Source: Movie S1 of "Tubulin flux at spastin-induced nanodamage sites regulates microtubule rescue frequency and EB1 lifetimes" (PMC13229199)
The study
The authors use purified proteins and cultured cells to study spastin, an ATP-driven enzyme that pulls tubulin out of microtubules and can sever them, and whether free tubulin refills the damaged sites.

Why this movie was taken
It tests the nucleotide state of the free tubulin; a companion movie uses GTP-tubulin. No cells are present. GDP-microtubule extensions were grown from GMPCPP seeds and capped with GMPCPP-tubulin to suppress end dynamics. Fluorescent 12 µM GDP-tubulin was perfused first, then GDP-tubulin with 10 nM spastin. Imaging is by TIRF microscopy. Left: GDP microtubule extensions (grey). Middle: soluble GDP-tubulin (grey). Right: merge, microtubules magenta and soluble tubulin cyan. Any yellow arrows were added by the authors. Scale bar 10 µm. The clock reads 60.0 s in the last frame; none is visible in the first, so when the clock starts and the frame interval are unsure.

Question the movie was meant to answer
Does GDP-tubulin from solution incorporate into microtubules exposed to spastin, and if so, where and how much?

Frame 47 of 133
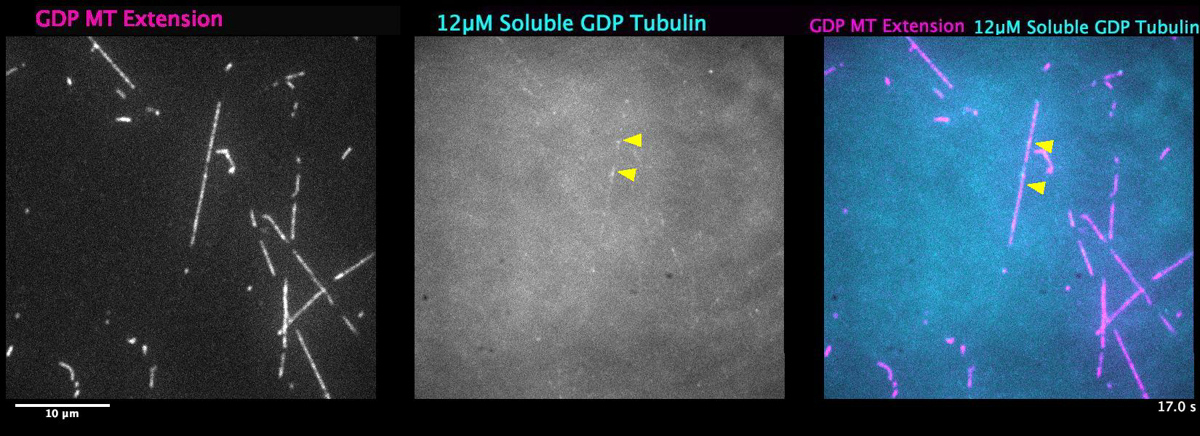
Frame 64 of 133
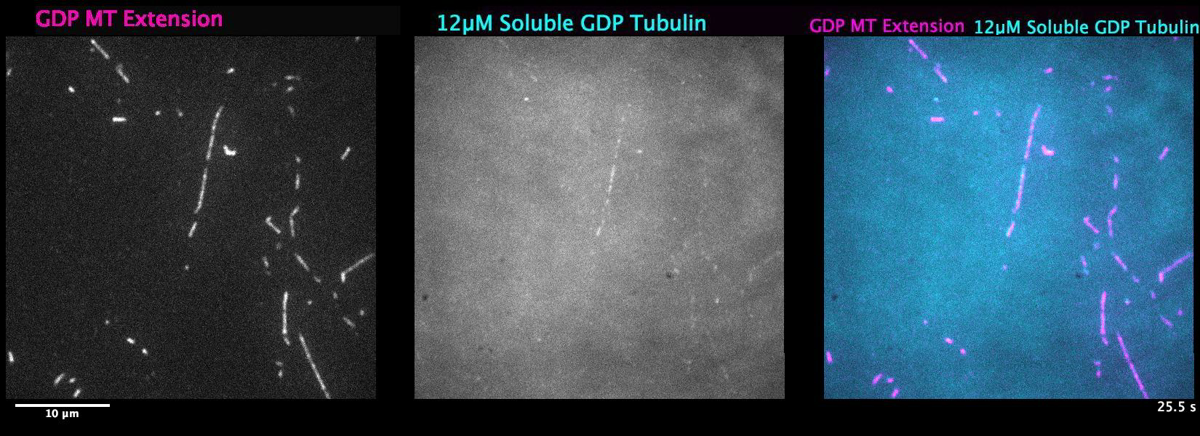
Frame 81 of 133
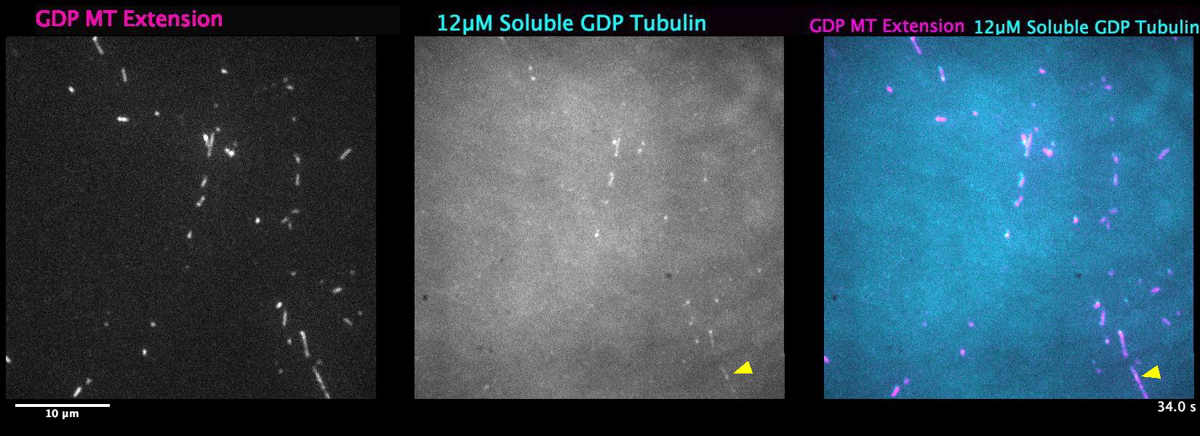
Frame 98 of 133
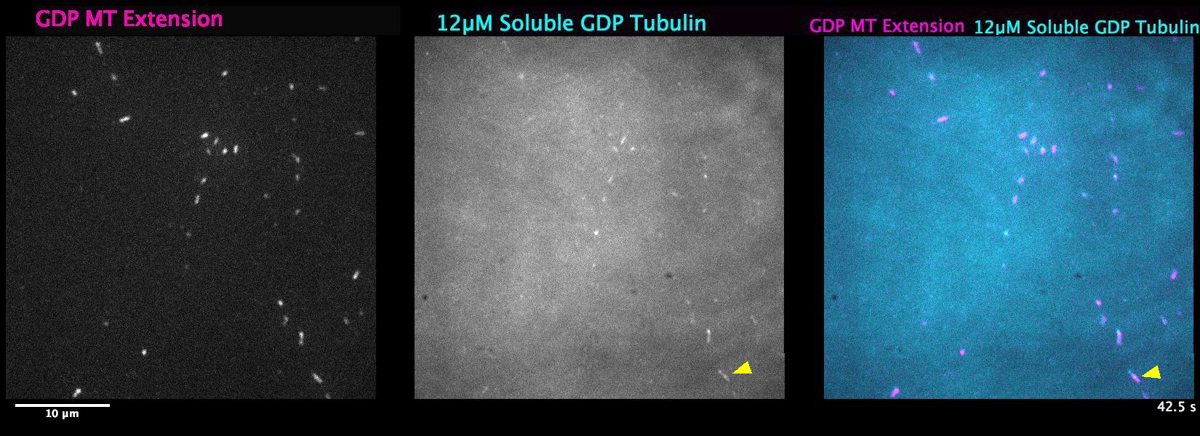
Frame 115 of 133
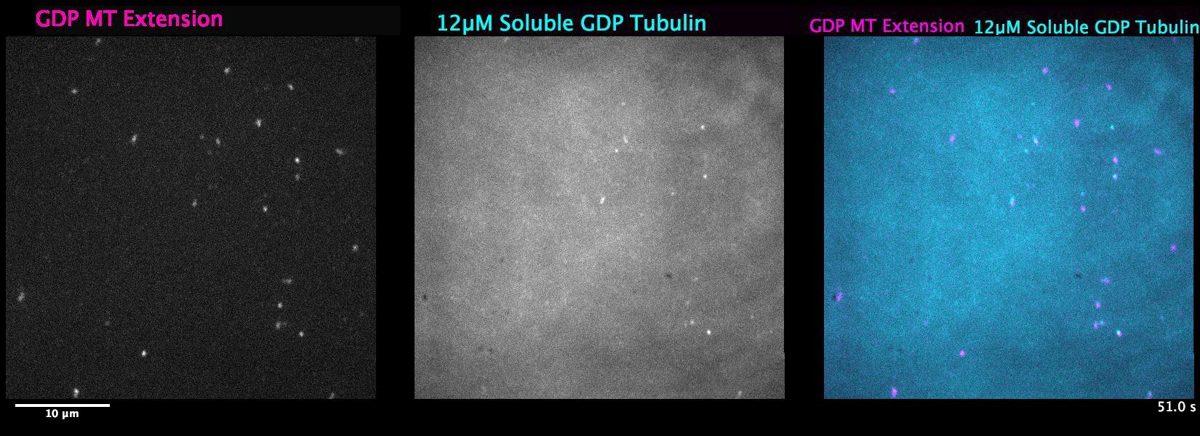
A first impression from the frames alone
Pieces that outlive the shaft's break-up lie where GDP-tubulin foci had formed. Frames: by 24-27.5 s this shaft carries an interrupted row of free-tubulin foci. When it falls apart, the pieces left at about 34 s (upper clump, middle piece, low spot) sit at focus positions, and the stretches between them go first. Inference: even GDP-tubulin may protect the lattice locally although it fails to save the shaft, or both signals may mark the same hidden feature, such as GMPCPP lattice or a tightly tethered site. The notes compare shafts but do not test this link within one shaft.

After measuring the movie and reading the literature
GDP-tubulin spots do not predict surviving microtubule pieces
When the enzyme spastin breaks up microtubules, the leftover pieces do carry newly bound GDP-tubulin, but in 6 of 6 microtubules measured the amount bound before the break-up did not predict, better than chance, which parts would last.

Spastin pulls tubulin out of microtubules, and free tubulin can refill the holes. Refilling with GTP-tubulin is known to stabilize the lattice. The first reader proposed that in this GDP-tubulin movie, pieces that outlive the collapse of one long shaft are those where GDP-tubulin foci had formed.

The claim needs foci, measured before gaps open, to predict local survival. That test came out negative. In six shafts of this movie the controlled correlations were 0.14, 0.25, -0.25, -0.30, -0.22 and 0.08, none significant; pooled -0.08, p=0.79. The 23 places where gaps opened had a mean early free-tubulin rank of 0.54 +/- 0.05, where 0.5 means no preference.

What the reader saw is real but late. At 34 s, 5 of 5 remaining pieces of the named shaft carry cyan. The same test finds this late overlap in 6 of 6 shafts (pooled 0.56), so it can detect a real match. But bound tubulin needs lattice to sit on, so late overlap is expected (inference).

Within the named shaft, 4 of 8, 5 of 9 and 7 of 11 foci in successive windows lay in later pieces, where half is expected by chance. Changing the detector and survival cut gave 0 of 18 significant results. One clear focus, at y=216, sat where a gap opened. The middle focus was already present in the pre-spastin image (13.8 units, off-shaft spread 2.2), and the upper clump includes a fragment that appears beside the shaft.

Some measurements lean the other way. Frames 53-63 give 0.29 (p=0.06), or 0.21 (p=0.13) with lattice and position controlled; two other variants reach 0.04-0.05, uncorrected for many tests. Raw correlations reach 0.49 and 0.31 in two other shafts, falling to 0.25 and 0.08 under control. Starting lattice or early cyan correlates with survival in some shafts, with opposite sign in others, so hidden features may matter at single sites. Weak links would be missed.

The 11 GTP shafts in S2 and S4 also show no early prediction (pooled -0.14 and -0.06). Since GTP repair does stabilize microtubules, this test cannot rule out protection as such; it shows only that these movies do not demonstrate it. S3 has too few foci.

The paper shows GDP-tubulin puncta and quantifies means per microtubule (Fig. 1, Fig. S1), without relating foci to breaks. The nearest opened relatives concern motors and GMPCPP islands. What remains is a negative result; why breaks fall where they do is untested.

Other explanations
(a) Incorporated GDP-tubulin weakly protects lattice locally. FOR: the frames 53-63 trend; positive sign in 3 of 6 shafts. AGAINST: 3 of 6 negative, pooled value below zero, 23 gap sites not avoiding foci, the y=216 break. The test gives no support for local protection even with GTP-tubulin, where stabilization is established by rescue assays; it is therefore a weak test of protection as such, since fragments drift off fixed tracks. Links below about 0.15 pooled are not detectable. About 0.05.

(b) A pre-existing feature (tether, overlapping fragment, lattice defect) both binds tubulin and holds a piece. FOR: the middle focus is present before spastin beside a bright mobile fragment; early cyan correlates with survival in some shafts (NW 0.56, R4 0.29, R2 0.26, S2-a 0.50). AGAINST: -0.10 in the named shaft and negative in others (R3 -0.43, S2-b -0.50). May hold for single sites; as the general cause about 0.08.

(c) Hidden GMPCPP or brighter lattice. FOR: starting lattice brightness correlates with survival in some other shafts (R2 0.40, NW 0.33, R4 0.31, S4-b 0.47), and caps carry 15% against 10% label. AGAINST: 0.10 in the named shaft, negative in others (S2-a -0.30, R1 -0.26). No third colour marks seeds or caps, so this cannot be settled. About 0.02 for the named pieces.

(d) Bleed-through. AGAINST: brightest early lattice objects show almost no cyan; starting lattice against cyan 0.11. Rejected.

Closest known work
NEAREST: PMC13229199 (opened; source). Same movie and same GDP-tubulin foci. Differs: no within-shaft test of foci against survival. What is left as new is only a negative test: 0 of 6 GDP shafts, 23 gap sites.
PMC7611741 (opened): free tubulin protects capped GDP microtubules from motor-induced breakage and incorporates as repair. Differs: motors rather than spastin, whole-microtubule survival, GTP-tubulin repair.
PMC3260198 (opened): islands containing GMPCPP slow depolymerization and cause rescue according to size and content. Differs: pre-made islands, no severing.
PMC7280784 (opened): tubulin incorporates at laser- or Taxol-washout damage, often incompletely. Differs: no spastin; the passages read do not test GDP-tubulin protection.
PMC6510489 (recalled as the earlier spastin/katanin repair paper) is not in the open collection, so unchecked.
PMC13159159, PMC13345139: search abstracts only.

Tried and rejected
Kymographs of both channels. Named shaft: four cyan windows, two survival definitions, two ranges, five control variants; most were not significant, but for frames 53-63 two variants of the full-range test reached one-sided p=0.04-0.05 (pre-spastin cyan controlled or subtracted), uncorrected for the many tests. Foci against pieces with shifted and mirrored nulls, lag-tolerant correlation, synthetic signals. Sensitivity of the foci count to detector and survival cut; pooled tests with a late-window positive control; gap sites. Six GDP and 11 GTP shafts.
Limits: fixed tracks miss fragments that bend or drift; one crossing region (R1, R2, R4 overlap other microtubules) contaminates survival; S2 shafts are censored (up to 66%); gap sites are local minima of survival time and include late ones.
COULD NOT BE RUN: a third colour for seeds and caps; a no-tubulin or inactive-spastin control in the same assay; raw intensities.
Artefacts checked: offset, saturation, repeated frames, arrows masked, bleed-through.

